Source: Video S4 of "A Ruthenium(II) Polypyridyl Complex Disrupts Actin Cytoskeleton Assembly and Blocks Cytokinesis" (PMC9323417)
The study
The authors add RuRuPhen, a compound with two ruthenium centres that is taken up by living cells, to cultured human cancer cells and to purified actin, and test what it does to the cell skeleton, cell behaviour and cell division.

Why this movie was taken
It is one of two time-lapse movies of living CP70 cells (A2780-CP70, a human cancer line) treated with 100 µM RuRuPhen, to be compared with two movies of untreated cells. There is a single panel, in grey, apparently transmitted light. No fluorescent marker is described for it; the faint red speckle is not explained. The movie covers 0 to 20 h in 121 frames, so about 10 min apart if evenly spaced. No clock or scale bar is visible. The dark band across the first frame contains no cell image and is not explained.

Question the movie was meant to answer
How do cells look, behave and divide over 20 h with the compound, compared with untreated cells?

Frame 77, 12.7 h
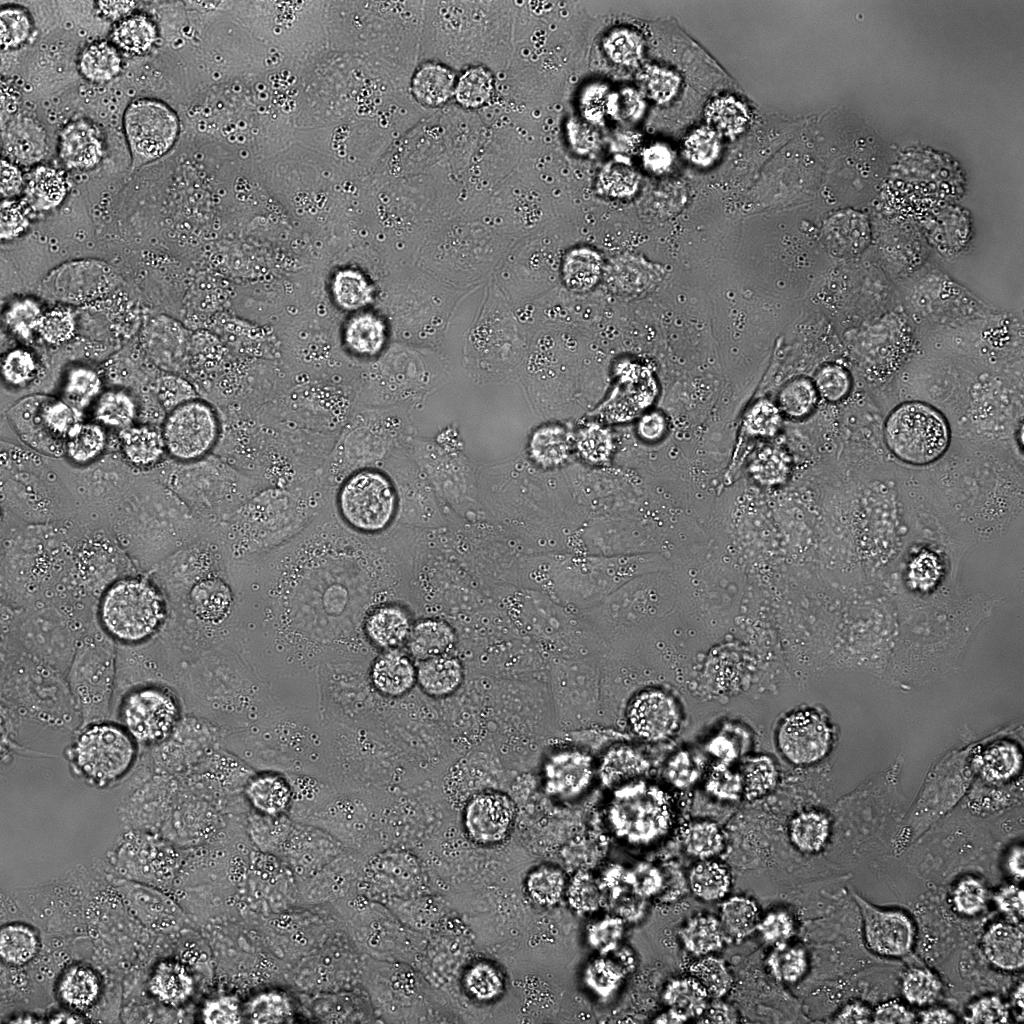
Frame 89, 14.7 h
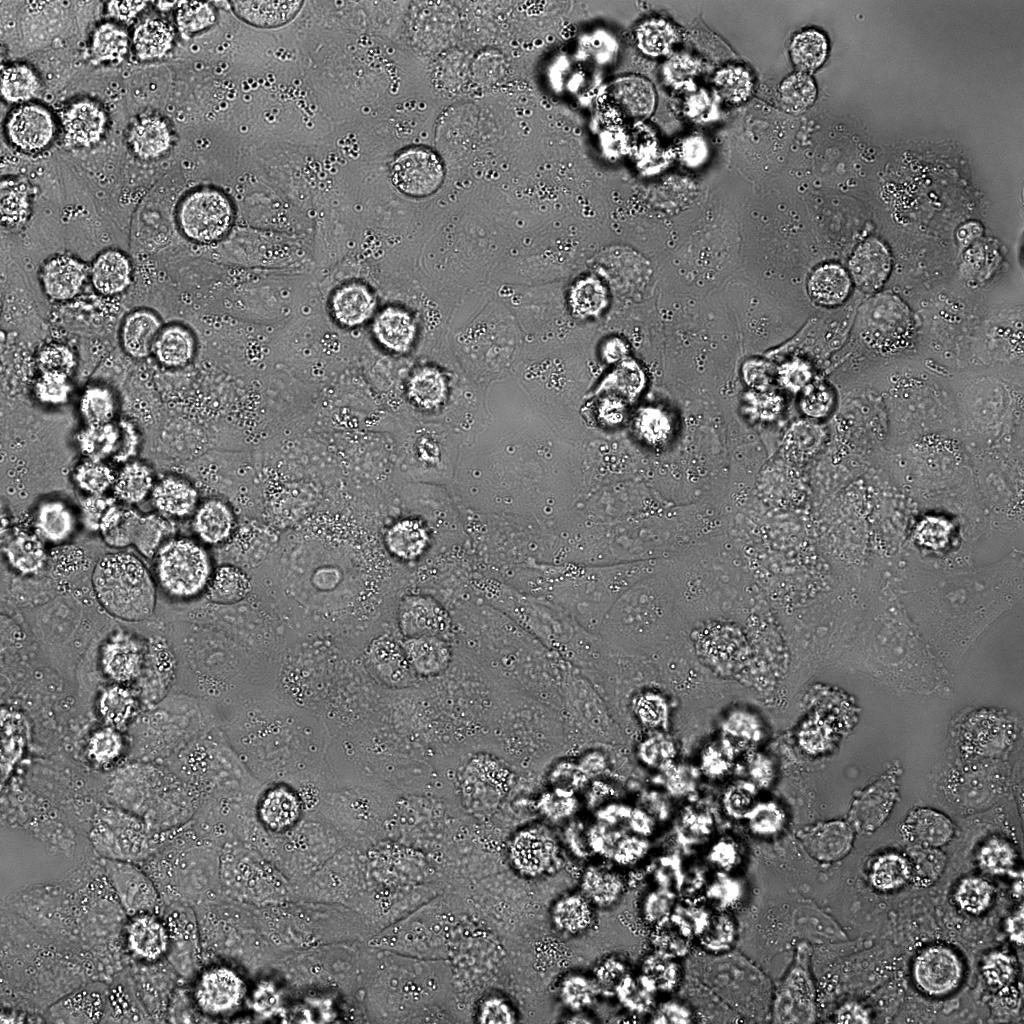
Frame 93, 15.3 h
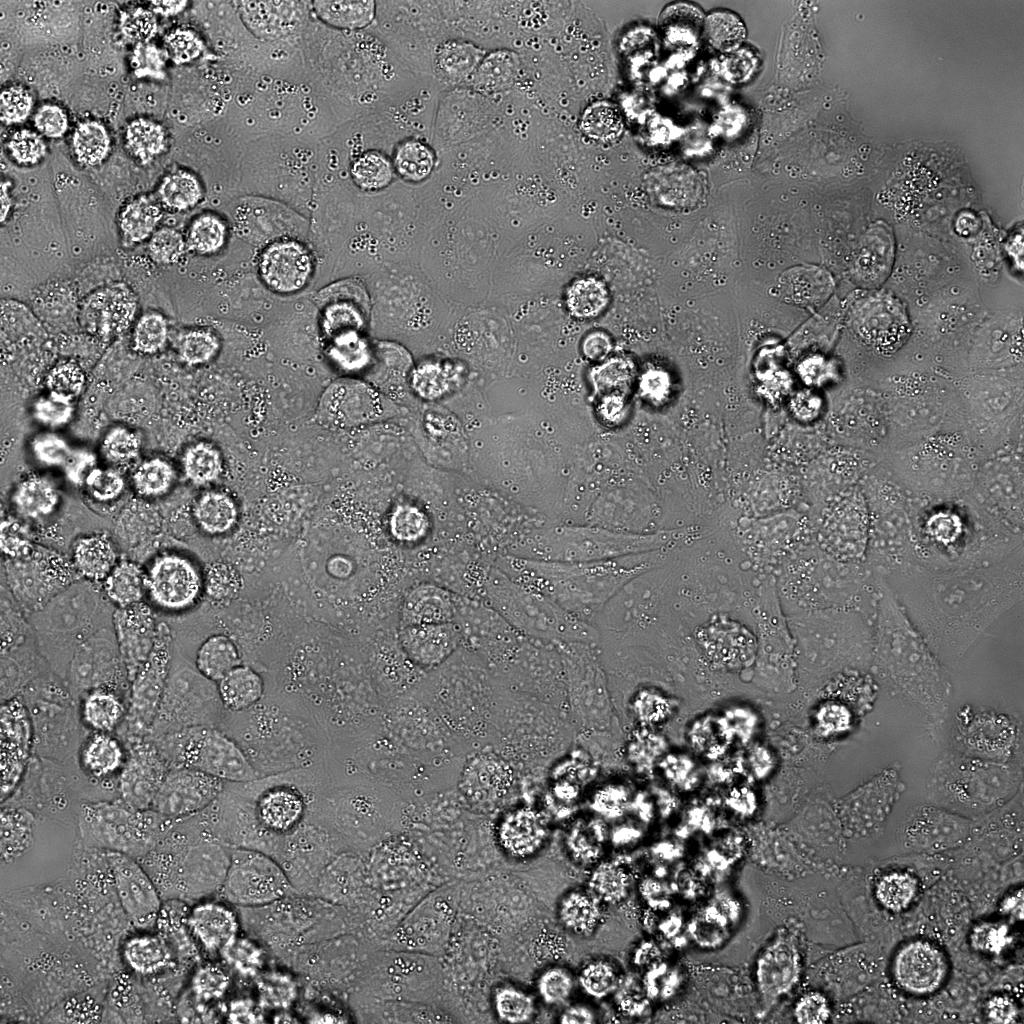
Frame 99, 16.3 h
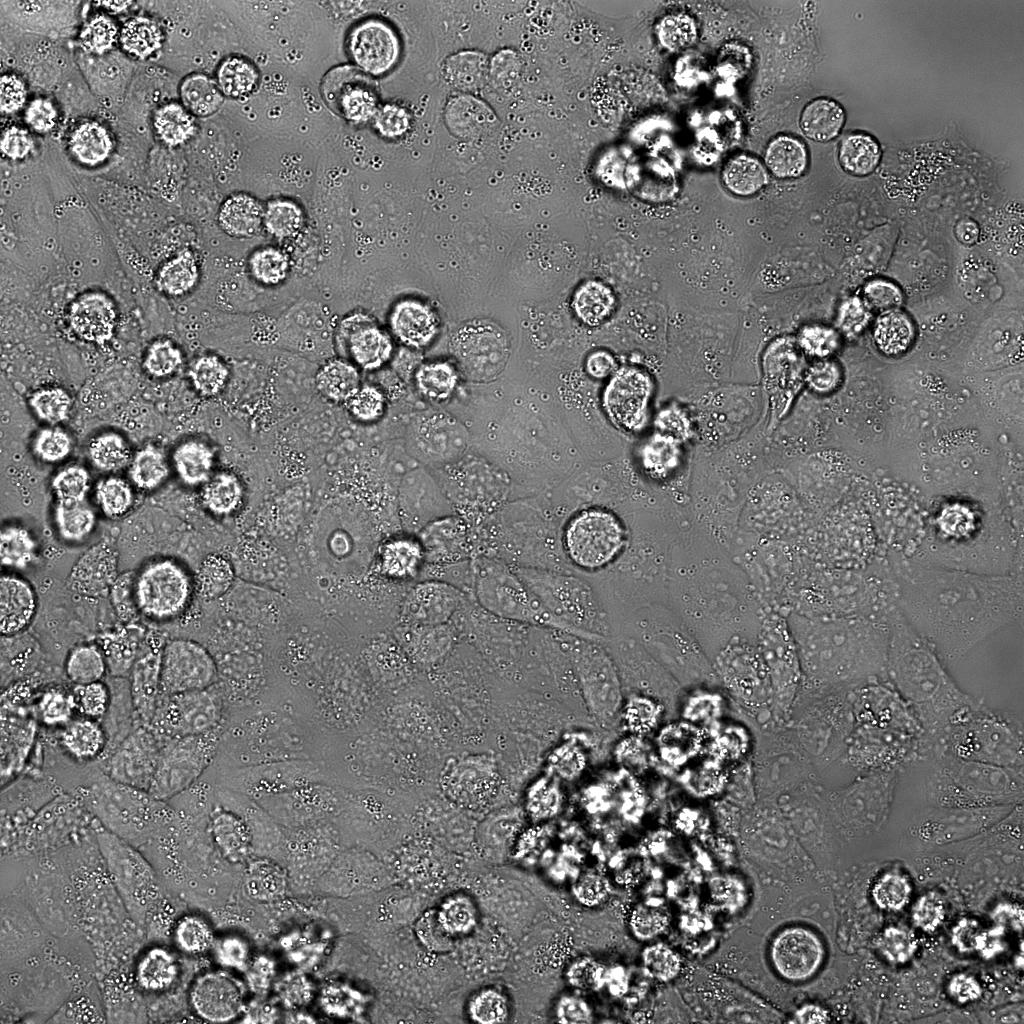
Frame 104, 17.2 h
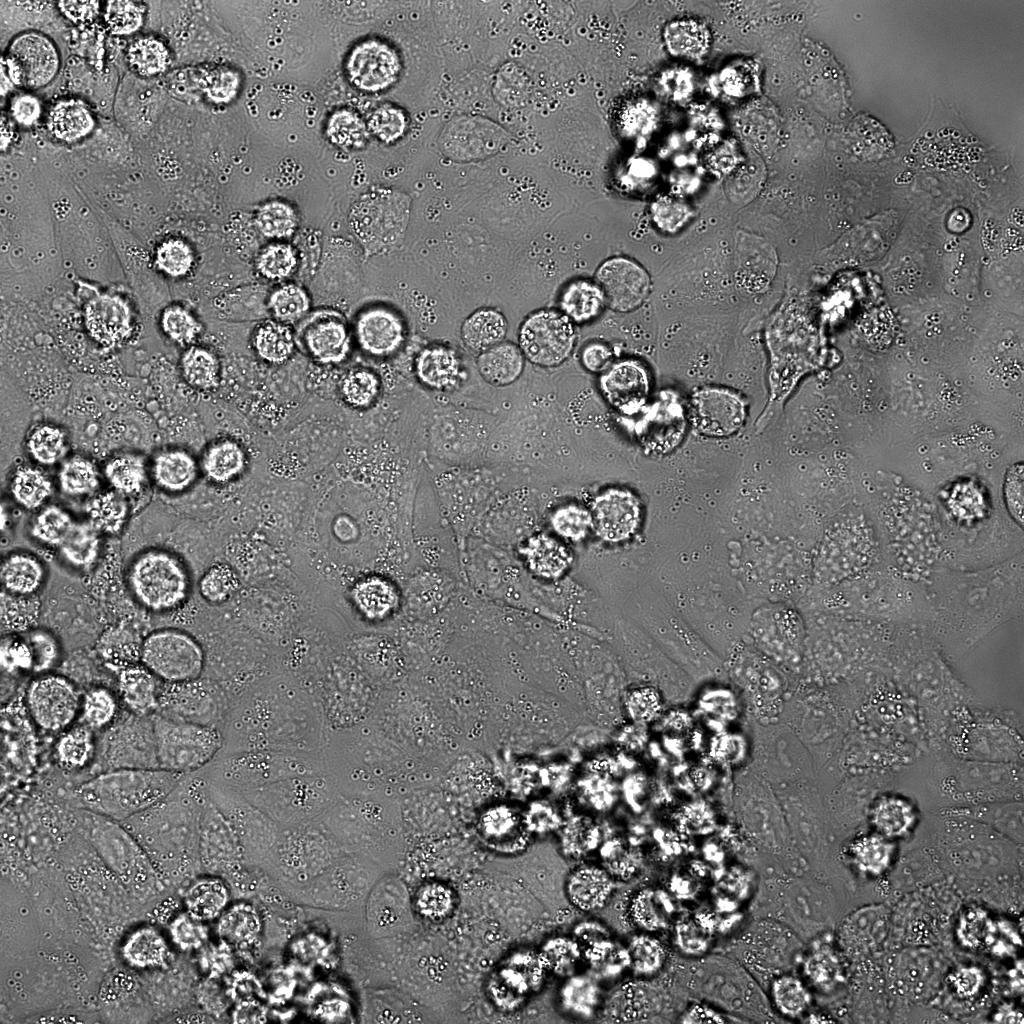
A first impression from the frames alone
One cell rounds as if for mitosis and keeps its full size and smooth outline for nearly 8 h while neighbours divide within an hour. Seen: a large granular flat cell at 12.0 h is a sphere by 12.3-12.5 h. It can be followed beside the chain to 20.0 h with almost unchanged diameter, no furrow and only slight roughening. Known: prolonged spindle-checkpoint arrest usually ends in death or slippage. Inference: the stable size and late absence of fragmentation fit mitotic arrest or a detached polyploid cell better than rapid apoptosis. If the dish was treated, this is the sort of minority response that an average division count would miss.

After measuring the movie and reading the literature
One cell stays round for nearly eight hours
In one movie, probably an untreated control, one granular cell rounds up and stays a full-sized, undivided ball for at least 7.7 hours while four timed neighbours divide within about half an hour; whether it is stuck in division or has merely lost its grip cannot be told without a chromosome marker.

What cannot be settled comes first: there is no chromatin marker or death dye and the movie ends with the cell still round, so its cause and fate are untested. A matched distribution of round-phase durations was not obtained, because my automated count proved unreliable.

The observation itself holds, for one cell. A granular flat cell at the left of the sheet becomes a full-sized sphere at frame 75 (12.3 h) and is followed in 47 of 47 frames to 20.0 h, at least 7.7 h. Its radius stays at 25.0-28.5 px, no step exceeds its own diameter, and no furrow appears. Four of four neighbouring spheres that I timed divided in about 20-30 min. The outline is smooth only for about the first half hour.

The evidence on its meaning is mixed. For a loosely attached cell outside mitosis: the cell was granular, retracted and tailed for about 1.5 h before rounding, no metaphase bar was recognised, and its dark halo grew wider than in comparison spheres. Against: its size is that of dividing cells, its edge roughness overlaps theirs, halo may reflect focus, and two other slowly rounding granular cells did divide. I lean to loss of attachment (about 50%) over mitotic arrest (25%) or non-apoptotic death (18%). Size gives no support for polyploidy.

The dish is probably not what the file order suggests. Figure S6a shows the field of s002 as control and that of s004 as RuRuPhen; s003 looks like s004, with streaked background and poor spreading. By elimination the main movie is the second control, and it shows the most movement. I put this at about 85%, not higher, because many round cells pile up by the end, unlike the control counts of Figure S6a, and red signal does not separate the dishes. If it is a control, the cell is not a minority drug response.

Other long-lived round cells exist: two possible ones in this movie, with uncertain identity or origin, and one checked in each of s003 and s004. None was verified in s002.

The source paper does not mention this cell or time single round phases, and says the drug does not cause mitotic arrest. The nearest papers opened study induced arrest or timed mitosis with markers. What remains is one real but unlabelled cell, of low interest; H2B imaging and a death dye would decide.

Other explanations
1. Mitotic arrest, about 25%. For: quick final rounding, mitotic size, no fragmentation, roughness like dividing cells. Against: no plate recognised, wide late halo, 7.7 h against 20-30 min in 4 of 4 timed neighbours. Not testable without a marker.
2. Dead or dying cell without apoptosis, about 18%. For: static size, no change of fate; the paper's control has ~12% trypan-blue-positive cells at 48 h (Fig. S8b). Against: no collapse, ghosting or fragmentation. No death dye.
3. Polyploid cell as a separate cause, about 5%. Size gives no support (25.0-28.5 px against 24.5-27.5 px in dividing neighbours), but ploidy was not measured.
4. Swapped identity or unseen division, under 2%: 47 of 47 frames tracked, no furrow.
5. RuRuPhen effect: needs the roughly 15% chance that the movie is treated. It would then be one of several round cells, as the paper reports more round cells with drug. It cuts across causes 1-3.

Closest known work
PMC9323417 (opened): same cells and movies; counts round cells as a population, does not time single ones.
PMC3006339 (passages opened): nearest for the arrest reading; cells held in mitosis by drug or Cdc20 knockdown die or slip. Differs: other lines, induced arrest, cyclin B1 reporter.
PMC3180452 (passages opened): H2B-GFP timing of mitosis in HeLa and A549; 25 nM nocodazole lengthens A549 mitosis to 34.8-37.8 min on average. Differs: chromatin marker, drug series.
PMC10764939, PMC5081682, PMC6838936 (abstracts only): mitotic apoptosis, survival after long mitosis, label-free fate tracking.
Left as new: only that one unlabelled A2780-CP70 cell stayed round for at least 7.7 h in this movie. Three searches are too few to claim absence from print.

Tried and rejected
First ring fit lost the cell in frames including 82, 87, 104 and from 115 on; replaced. First detector run gave no output. First crop of the larger sphere was off target, redone. Persistence histogram in four movies rejected as a rate: it split the target (frames 74-92, 87-114) and linked flat, irregular or successive cells. Roughness rejected as evidence of non-mitosis: it overlaps comparison spheres. Red signal rejected as a treatment test: the control s002 also has it. Not run: matched distribution of round-phase durations in treated and control movies, and a count of how many dividing cells show a bar.

